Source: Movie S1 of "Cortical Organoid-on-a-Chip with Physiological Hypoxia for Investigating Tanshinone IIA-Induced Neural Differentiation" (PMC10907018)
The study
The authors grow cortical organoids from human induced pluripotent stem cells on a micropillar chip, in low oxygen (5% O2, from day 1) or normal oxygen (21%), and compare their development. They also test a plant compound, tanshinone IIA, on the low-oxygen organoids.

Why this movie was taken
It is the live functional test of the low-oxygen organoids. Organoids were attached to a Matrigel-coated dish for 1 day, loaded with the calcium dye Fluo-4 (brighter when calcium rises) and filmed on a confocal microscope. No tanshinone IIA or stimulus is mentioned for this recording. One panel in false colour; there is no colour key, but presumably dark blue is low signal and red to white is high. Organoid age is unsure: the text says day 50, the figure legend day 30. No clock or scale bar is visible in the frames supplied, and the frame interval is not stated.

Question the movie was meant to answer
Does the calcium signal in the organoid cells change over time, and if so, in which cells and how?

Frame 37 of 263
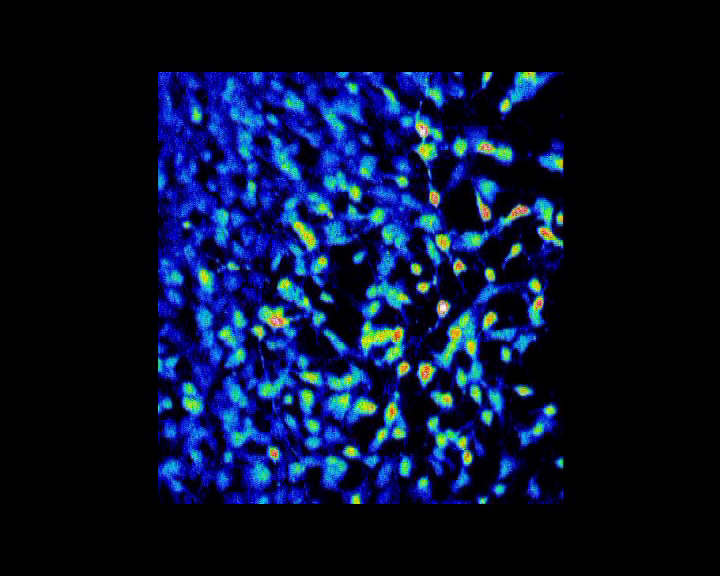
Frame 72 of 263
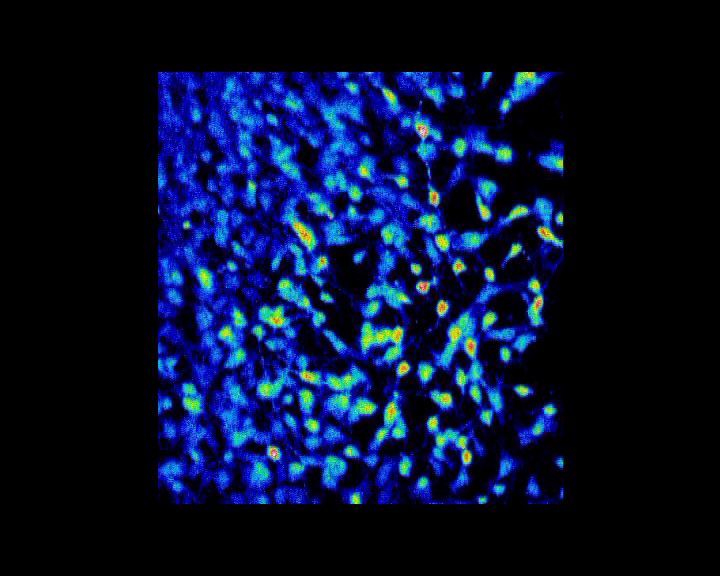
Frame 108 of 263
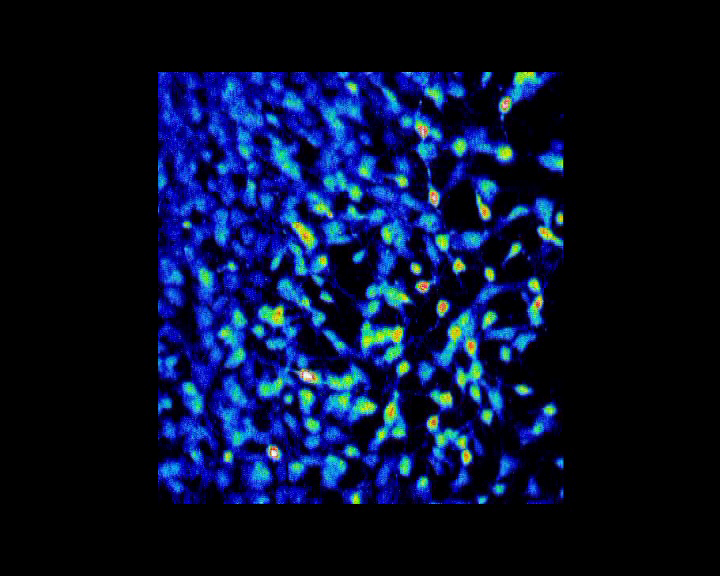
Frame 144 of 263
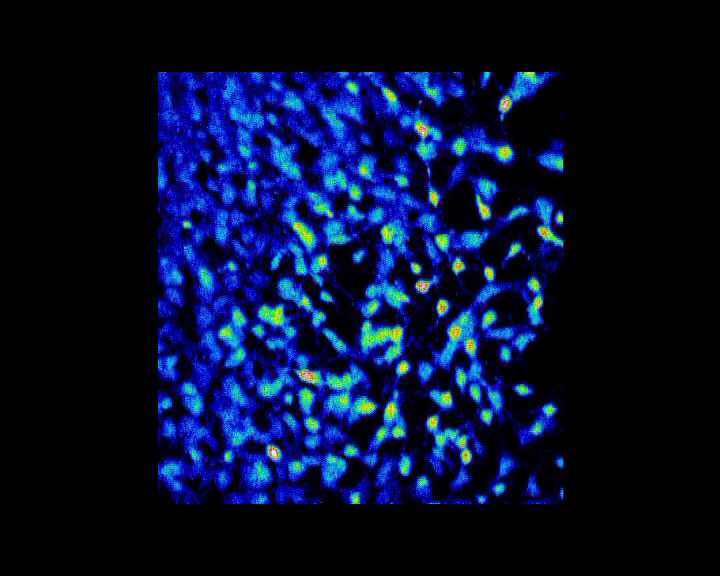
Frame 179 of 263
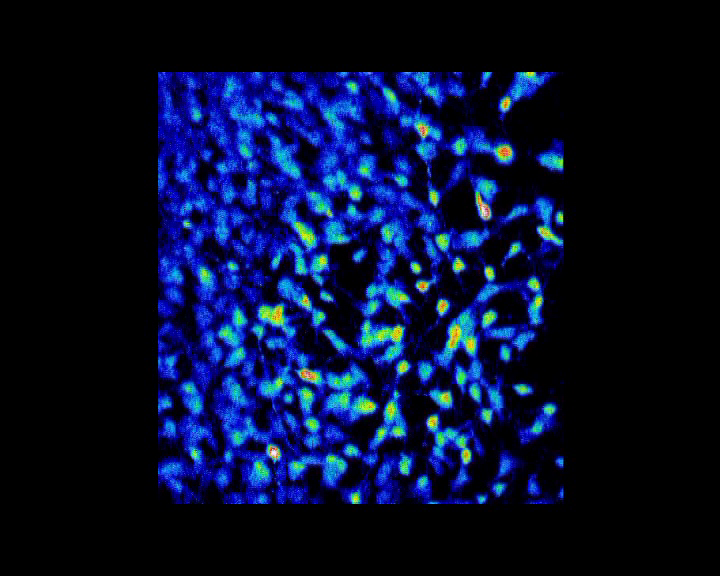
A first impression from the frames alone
Four cells peak in the same order twice, and the second pass is slower. Seen: the slender cell is near its top at about 19-29, the central cell at 29-44, the cell below at 40-44 and its neighbour near 51. Later the slender cell peaks at 179-201, the central cell is high from 194, the cell below peaks at 222-229 and the neighbour rises at about 240. The earlier notes treated these as separate pairs. The central cell's trailing neurite points roughly toward the lower pair. Inference: this could be a small wired sequence, or slow paracrine coupling, replayed at roughly half speed. Cautions: only two repeats; the cells were picked after the fact from about 151; the slender cell was already raised at frame 1; the neighbour also rose alone near frame 122.

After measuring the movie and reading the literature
Repeated four-cell calcium order, not beyond chance
Four nearby cells in one human brain organoid began slow calcium rises in the same order twice in about two and a half minutes, but their peaks did not keep that order, and randomly shifted recordings give such coincidences about as often.

The question is whether four cells at the loose edge of a hypoxic human cortical organoid form a small circuit that runs the same sequence twice, more slowly the second time.

First, what went against the claim. The peaks keep the stated order in only one of two passes. Repetition beyond chance is not shown: the best of 24 settings gives p 0.014, which becomes 0.16 after correction. Stimulation, blockers and a second recording cannot be tested here.

The calcium rises are genuine. The movie holds 74 distinct images padded to 263 frames, about 2 s apart if the paper's time axis applies. The rises stand many times above noise, drift is about a pixel and no image recurs. Single cells brighten while neighbours stay level.

In the first pass the peaks fall at frames 26, 37, 40 and 51. In the second, the slender cell peaks at 197 and the lower cell at 226, while the central cell is on a plateau from 219 to 237. Onsets do keep the order: 8, 22, 33, 44, then 154, 194, 201, 240. Yet two gaps lengthen nearly fourfold while the middle one shortens, so this is not a slowed copy. The slender cell and the neighbour each also have an extra event.

With 19 cells making at least two slow transients, some four-cell orders must recur. Across the field there were 227 double passes by onset against a shifted median of 271, and 84 by peak against 218. This null has a limit: the same four-cell chain planted in shuffled data was found field-wide in only 3 of 60 runs, and in 28 of 60 with links to 110 px. It rules out many chains, not one.

The most suggestive piece is the central cell and the one below. They rise within a few images of each other twice, and the central cell's neurite brightens and runs toward the lower pair. But their correlation is not unusual (p 0.11 to 0.23) and contact is unresolved.

The paper plots the slender cell as ROI3 and reports transients without analysing order; its other figures hold no calcium data. Early human networks are known to be largely asynchronous with small groups. Repeating sequences shown elsewhere rest on millisecond timing and surrogate tests.

I conclude that the sequence is most likely a coincidence found by looking. What is seen is a repeated onset order in four cells of one movie; coupling, replay and mechanism are untested, and lack of coordination is inferred.

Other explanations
1. Coupling of only the central cell and the cell below, 68 px apart (about 9%). For: close onsets in both passes (22/33, 194/201; threshold crossings 190/194), r 0.54; the central cell's neurite brightens with it and runs to about (417,350), toward the lower pair. Against: circular-shift p 0.11, or 0.23 with a lag of up to 3 images; 7% of active pairs correlate as well; neurite contact not seen.
2. Four-cell wired or slow paracrine sequence (about 6%). For: repeated onset order; local onset hint; weak power to reject it. Against: peak order, unequal gaps, extra events, corrected p 0.10-0.16. Delays of about 4-22 s are too long for single synaptic steps (established knowledge).
3. Artefact making the rises (about 3%). For: slow drift and decline exist. Against: they are small, no repeated images, no field-wide onset step at frames 190-194, and single cells rise while neighbours do not.

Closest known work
Nearest: PMC6739638 (opened, passages): calcium imaging of networks from human cerebral organoids; 16 days after dissociation almost all transients are individual and non-synchronised, with small synchronous groups. Same: unsynchronised single-cell transients with small groups. Differs: dissociated culture, faster sampling, CNQX and D-APV; no repeated four-cell order in the passages read. Left as new: only an unproven onset order in four cells, so nothing established.
PMC5845705 (opened, passages): hPSC networks mainly asynchronous (7 of 9) before 3 weeks of adherent culture. Same: early asynchrony. Differs: adherent networks with MEA and blockers.
PMC3689151 (opened, passages): repeated multineuronal sequences in hippocampal CA3 ex vivo, tested against surrogates; excess falls with coarser timing. Same: question and test logic. Differs: millisecond timing, many events.
PMC9338020 (opened, passages): directed functional connectivity in human brain organoids from spike latencies within 20 ms. Differs: electrical, millisecond scale.

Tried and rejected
Peak-based sequence: fails in pass 2. Field-wide excess of repeated orders: none at any of four event thresholds, but this test finds a planted four-cell chain in only 3 of 60 runs. Short-range chains: nominal onset excess at threshold 0.08 with 70 px (p 0.014-0.04, 1 chain) and 0.10 with 110 px (p 0.03-0.048, 5 chains); corrected p 0.16 over 24 settings, 0.10 over onset settings; no peak setting below 0.13. Pairwise coupling: slender-central r -0.13, central-below 0.54, below-neighbour 0.30, none beyond circular shifts; slender-central reaches 0.77 at a lag of 11 images, found by lag search and not tested. The lag-search pair test cannot give p below about 0.09 with 74 images, so its lack of p<=0.05 pairs carries no weight. Neurite contact: not resolved. Splices, large drift, field-wide jumps: not found.

